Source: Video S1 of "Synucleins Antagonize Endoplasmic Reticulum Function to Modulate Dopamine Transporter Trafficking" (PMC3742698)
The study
The authors use human neuroblastoma SH-SY5Y cells to test whether the three synucleins (alpha, beta, gamma) affect where the dopamine transporter (DAT) is located in the cell and how it is trafficked.

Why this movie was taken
It is a FRAP (fluorescence recovery after photobleaching) experiment on live cells, 24 h after transfection with DAT-mCherry and one GFP-tagged synuclein. Greyscale appears to be DAT-mCherry; synuclein-GFP is not shown separately. Four stacked panels, each a field near the edge of a cell: DAT alone (GFP-negative cell), then DAT with a-Syn, b-Syn or g-Syn. Each panel has two red boxes: by the methods, one is bleached with the 543 nm laser and one is an unbleached reference; the labels do not say which is which. Three pre-bleach frames, then about 27 s after the bleach, one image every 0.3 s by the methods. The text above the panels reads BLEACH in the first usable frame and 27.104 sec in the last. Confocal, 37°C, scale bar 5 µm.

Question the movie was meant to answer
After bleaching, how much DAT-mCherry fluorescence returns to the bleached box, how fast, and does this differ between the four conditions?

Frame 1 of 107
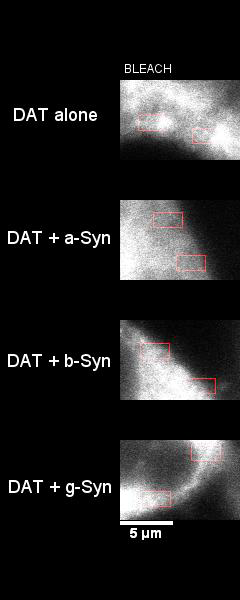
The dopamine transporter (DAT) is a twelve-pass membrane protein that uses the sodium gradient to carry dopamine back into neurons, so its capacity depends on how much sits at the surface. DAT diffuses within membranes and cycles through endosomes. Synucleins are small, lipid-binding proteins abundant at presynaptic terminals. In other work alpha-synuclein associates with DAT, but reports conflict on whether it raises, lowers or leaves unchanged DAT function (PMC8081845). Bleaching destroys mCherry fluorescence locally, so any return must come from unbleached DAT moving in. Over 27 s that would mean mainly lateral diffusion or carrier movement, not new synthesis; DAT that is tethered or confined would leave a lasting deficit.

DAT-mCherry is already plentiful near the edge of all four cells. With DAT alone it gathers in bright patches. In the alpha-synuclein cell it is smoother and fades toward the margin, while in the beta-synuclein cell it fills a broad, bright border. In the gamma-synuclein cell a thin DAT-rich rim joins two bright regions around a DAT-poor interior, perhaps the nucleus. Much of this could be intracellular: in another cell from this study, DAT-mCherry fills the cytoplasm and overlaps an ER stain, so ER is as likely as endosomes or surface folds. With one cell per condition, these patterns cannot be credited to the synucleins. Despite the BLEACH label, no box is depleted yet, so this is the starting distribution, with saturated areas hiding small losses.

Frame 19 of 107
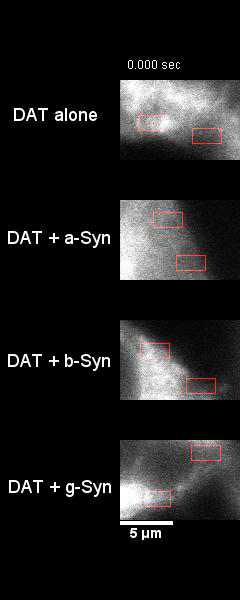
The bleach has now destroyed mCherry on a local pool of DAT in each cell. The transporters are presumably still there but dark, so the clock at 0.000 s marks the start of recovery. The losses identify the bleached boxes: the one over the bright patch's edge with DAT alone, the one where the margin reaches farther out with alpha-synuclein, the one at the tapering corner of the border with beta-synuclein, and the one at the far end of the rim with gamma-synuclein. These fall to about 37%, 60%, 41% and 47% of their starting signal. The other boxes keep roughly 86-93%, as references should.

The deficit spills beyond the boxes in all four cells: each box covers about 4 µm², but a loss of a fifth or more extends over roughly 15-30 µm². With DAT alone it takes in the neighbouring DAT-rich patch, and with gamma-synuclein much of the connecting rim, although a small inward shift of that cell's margin adds to the apparent loss there. Bleached DAT may have diffused out during the pulse, but laser light spreading outside the box could do the same. The loss is shallowest with alpha-synuclein, which could reflect rapid exchange or simply weaker bleaching, so recovery must be judged against each cell's own drop. No return can be read from this first moment.

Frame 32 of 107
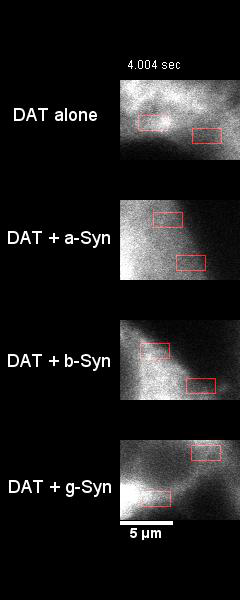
Unbleached DAT is already mixing back into the depleted region in all four cells. Measured against the reference boxes, the bleached boxes climb over these 4 s from about 40 to 48% of their starting level with DAT alone, 67 to 74% with alpha-synuclein, 44 to 51% with beta-synuclein and 54 to 66% with gamma-synuclein. Each rise is gradual, with no single jump. It is easiest to see in the gamma-synuclein cell, where the area around the box brightens too, matching the earlier spill-over of the bleach, so the refilling pool must lie farther away.

Lateral diffusion suits this timing. Tracked surface DAT in HEK cells has a median diffusion coefficient near 0.03 µm²/s (PMC6872175), enough to spread about 0.7 µm in 4 s, and DAT within ER membranes would mix in the same way. Moving vesicles could also contribute, but no discrete carrier is seen entering a box.

Some of each rise reflects the reference losing signal to imaging and outward exchange, so the percentages are approximate. In the gamma-synuclein cell the rim also edges inward and blurs slightly, so movement adds uncertainty there. With DAT alone the compact bright patch keeps its place, suggesting a stable structure whose molecules may still exchange. These differences cannot yet rank the synucleins.

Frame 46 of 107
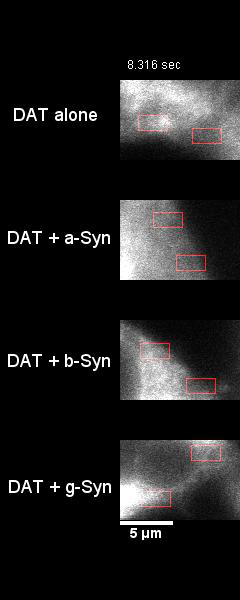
DAT keeps refilling the bleached areas in all four cells, gradually, as expected when the bleached zone is much wider than the box. By 8.3 s the bleached boxes stand at about 54% of their starting level with DAT alone, 80% with alpha-synuclein, 59% with beta-synuclein and 75% with gamma-synuclein, relative to their references. In the gamma-synuclein cell the gain is still large, and it is strongest along the box's outer side. That side was the brightest part before the bleach, so it may be refilling from a DAT-rich reservoir beyond the box or simply regaining its original pattern.

With beta-synuclein, the bleached corner is still dim beside the bright DAT-rich border, but it brightens while the border fades, so the step between them flattens. That is the pattern expected if bright and bleached DAT exchange across it, without needing a sharp advancing front. A faint spot just outside stays put, so it is not a carrier delivering DAT.

The gains with DAT alone and alpha-synuclein are small enough to be lost in the flicker by eye. Continued imaging dims mCherry in the reference boxes, which masks part of the return in the unadjusted pictures.

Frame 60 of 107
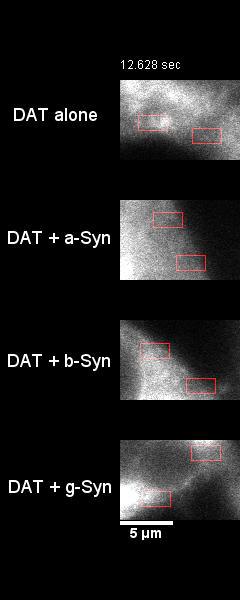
DAT continues to return, and none of the four cells has reached a plateau. From 8 to 12.6 s the bleached boxes rise to about 61% of their starting level with DAT alone, 87% with alpha-synuclein, 70% with beta-synuclein and 81% with gamma-synuclein, relative to their references. The changes are slow enough to hide in frame-to-frame flicker. Slow refilling is expected here: with the median diffusion coefficient found for surface DAT in HEK cells, near 0.03 µm²/s (PMC6872175), transporters spread only about 1.2 µm in 12 s, while the depleted zone is several micrometres across.

The beta-synuclein corner makes the steadiest gain, and its boundary with the DAT-rich border keeps softening as bright DAT is exchanged for bleached DAT. In the gamma-synuclein cell the inner part of the box now gains little while its outer side still brightens, so refilling is uneven. That cell's rim has also moved inward by about 0.4 µm since the bleach and drawn the margin into its reference box, so its corrected figure is the least secure. With DAT alone, the compact patch holds its position while fading slightly, consistent with an anchored or slow-moving compartment.

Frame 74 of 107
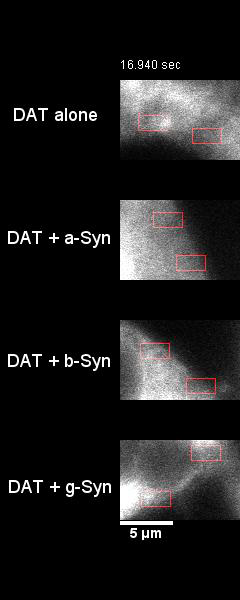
Recovery now separates into slowing and continuing pools. With DAT alone the bleached box itself stops brightening, and its level relative to the reference edges up only because the reference fades, to about 65% of the start by 17 s. The alpha- and beta-synuclein boxes still gain, reaching about 90% and 76%. In the beta-synuclein cell DAT keeps crossing into the bleached corner, which remains dimmer than its border.

In the gamma-synuclein cell the box barely changes, but the rim joining the two DAT-rich ends becomes brighter, narrower and more continuous. At the same time the rim moves inward, its outer edge now lying about 0.5 µm inside its position just after the bleach. A shifting cell margin, perhaps a small retraction or focus change, therefore explains the brighter rim at least as well as unbleached DAT spreading along it; no front travels from one end to the other. The same movement shrinks the bright area inside the reference box, so this cell's apparent recovery of about 86% is probably inflated.

The slowing with DAT alone could mean that some DAT is tethered or held in compartments, or that the wide bleach left few fluorescent neighbours nearby.

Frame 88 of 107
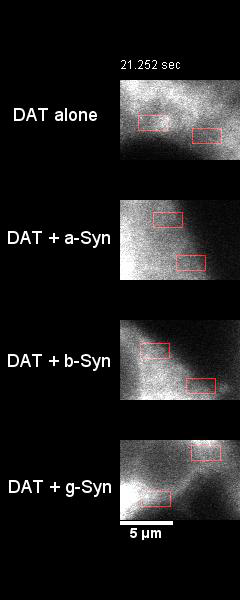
DAT still flows into the bleached corner of the beta-synuclein cell, which climbs from about 76 to 83% of its starting level between 17 and 21 s, relative to its reference. The other three cells pause. With DAT alone the box stays near 67%, and the alpha-synuclein box near 89%, where its reference brightens as fast as it does. Such a pause could mark the end of a quickly exchanging fraction, but 4 s is too short to call a final plateau.

In the gamma-synuclein cell, the rim's earlier gain does not build: its margin stops moving inward and begins to relax outward, and the rim ends fainter and more diffuse. That weakens the idea that unbleached DAT was spreading along the rim and favours movement of the membrane or focus. The bleached box keeps its bright outer side without a further net gain.

With DAT alone, the compact patch stays in place and fades slowly. Endosomal cycling of DAT generally takes minutes, so DAT held in compartments could look immobile here without being permanently anchored. Whether synucleins alter any of this cannot be told from one cell each.

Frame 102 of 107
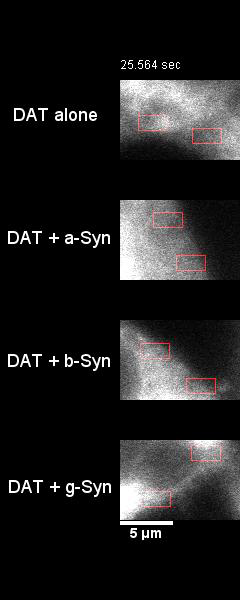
The gamma-synuclein cell's margin relaxes outward again, and between 21 and 25.5 s its bleached box brightens markedly. The reference box at the other end of the rim brightens as well, so much of this is a shift of the whole cell or focus, with a progressively brightened display adding to it; only a modest part, if any, can be new DAT arriving. The gain includes the outer side of the box and does not spread inward as a front.

DAT continues to return in the beta-synuclein cell, whose bleached corner reaches about 89% of its starting level relative to its reference, and the step from the DAT-rich border is now shallow. The alpha-synuclein box rises to about 94%, so little of its small bleach remains. With DAT alone the box has gained only slightly, to about 70%, and the deficit beside the bright patch is still plain. The compact patch keeps its place as it fades, which fits a persistent DAT-rich structure rather than one that is dispersing.

Part of the lasting deficit with DAT alone may be immobile transporter, but neighbours that were themselves bleached would also limit what can return. Separating mobile fraction from bleach depth needs reference-corrected curves from many cells.

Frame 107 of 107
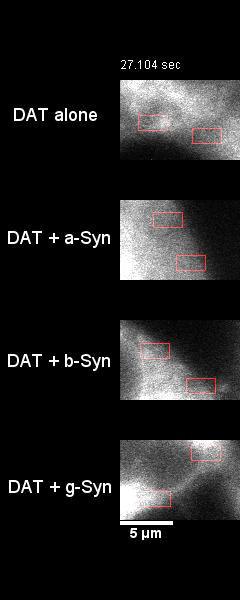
DAT changes little in the last 1.5 s: the beta- and gamma-synuclein boxes hold steady relative to their references, and the small rises with DAT alone and alpha-synuclein are too brief to interpret alone. At 27 s the bleached boxes stand near 73% of their starting level with DAT alone, 96% with alpha-synuclein, 89% with beta-synuclein and 86% with gamma-synuclein, relative to their references. With DAT alone the compact patch is still in place, and the beta-synuclein corner remains slightly dim beside its border. The gamma-synuclein box keeps its bright outer side.

Across the movie, DAT-mCherry returns gradually in all four cells, mostly without discrete carriers, as expected for transporters diffusing through continuous membrane around a wide bleach. The remaining deficit could be confined DAT, slowly cycling compartments or equally bleached neighbours. The gamma-synuclein figure is the weakest, because that cell's margin moved in and partly back out through its reference box. Unadjusted, only about a quarter of the loss is regained with DAT alone and about half in the others.

One cell per condition, with unequal bleaching, cannot show whether any synuclein alters DAT mobility.

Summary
DAT diffuses in membranes and cycles through endosomes, so bleached DAT-mCherry recovers only where fluorescent transporters can move in. Before the bleach, DAT formed bright patches (DAT alone), a smooth field (alpha-synuclein), a dense border (beta-synuclein) and two rich regions joined by a rim (gamma-synuclein). By 0 s, one box in each cell had fallen to about 37-60% of its starting signal, least deeply with alpha-synuclein, and the loss spread well beyond the roughly 4 µm² box in every cell. DAT then returned gradually in all four cells, already measurable by 4 s. It slowed after about 13 s with DAT alone and continued until about 25 s with beta-synuclein. In the gamma-synuclein cell the rim moved inward by about 0.5 µm until 17 s and partly back by 25 s, which sharpened and brightened the rim and disturbed the reference box. Diffusion through continuous membrane, with some confinement and depleted neighbouring pools, could together explain slow, incomplete recovery.

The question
The movie answers partly. Relative to the reference boxes, the bleached boxes go from 0 to 27 s from about 40 to 73% of their starting level with DAT alone, 67 to 96% with alpha-synuclein, 44 to 89% with beta-synuclein and 54 to 86% with gamma-synuclein. Without that correction, about a quarter of the loss returns with DAT alone and about half in each of the others. These values depend on the reference: using a more distant region gives lower end points of about 57%, 86% and 85% for DAT alone, alpha- and beta-synuclein. A gain with gamma-synuclein is clear in the first 8 s, but the cell's movement makes its later curve unreliable. The display also seems to be brightened as mCherry fades, and some areas are saturated. Recovery is mostly gradual over tens of seconds, but I cannot give mobile fractions or firm half-times. DAT alone regains least here, yet the movie does not show that the conditions differ: there is one cell each, with different DAT distributions and bleach depths. Curves from many cells are needed.

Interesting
First, each bleach darkened an area several times larger than its box. DAT there may share a continuous membrane, possibly ER, since another cell in this study shows DAT-mCherry overlapping an ER stain, and exchange during the pulse. I am confident of the wide loss but not its cause, because stray laser light fits too. Bleaching fixed cells would measure the optical spread; repeated bleaching of one spot would test connectivity.

Second, the gamma-synuclein cell's margin moves inward and back while its rim brightens and fades. I am confident of the movement, but whether it is membrane retraction or focus change is open. A second membrane marker imaged in several planes would separate these from DAT spreading along the rim.

Third, with DAT alone, the compact patch in the reference box stays in place for 27 s while fading more than its surroundings. It could be a slow-moving endosome, a membrane fold or dense ER. I am fairly confident of its position, but not its identity; the fading may be imaging bleach, exchange or focus. Compartment markers and surface labelling of DAT would help.

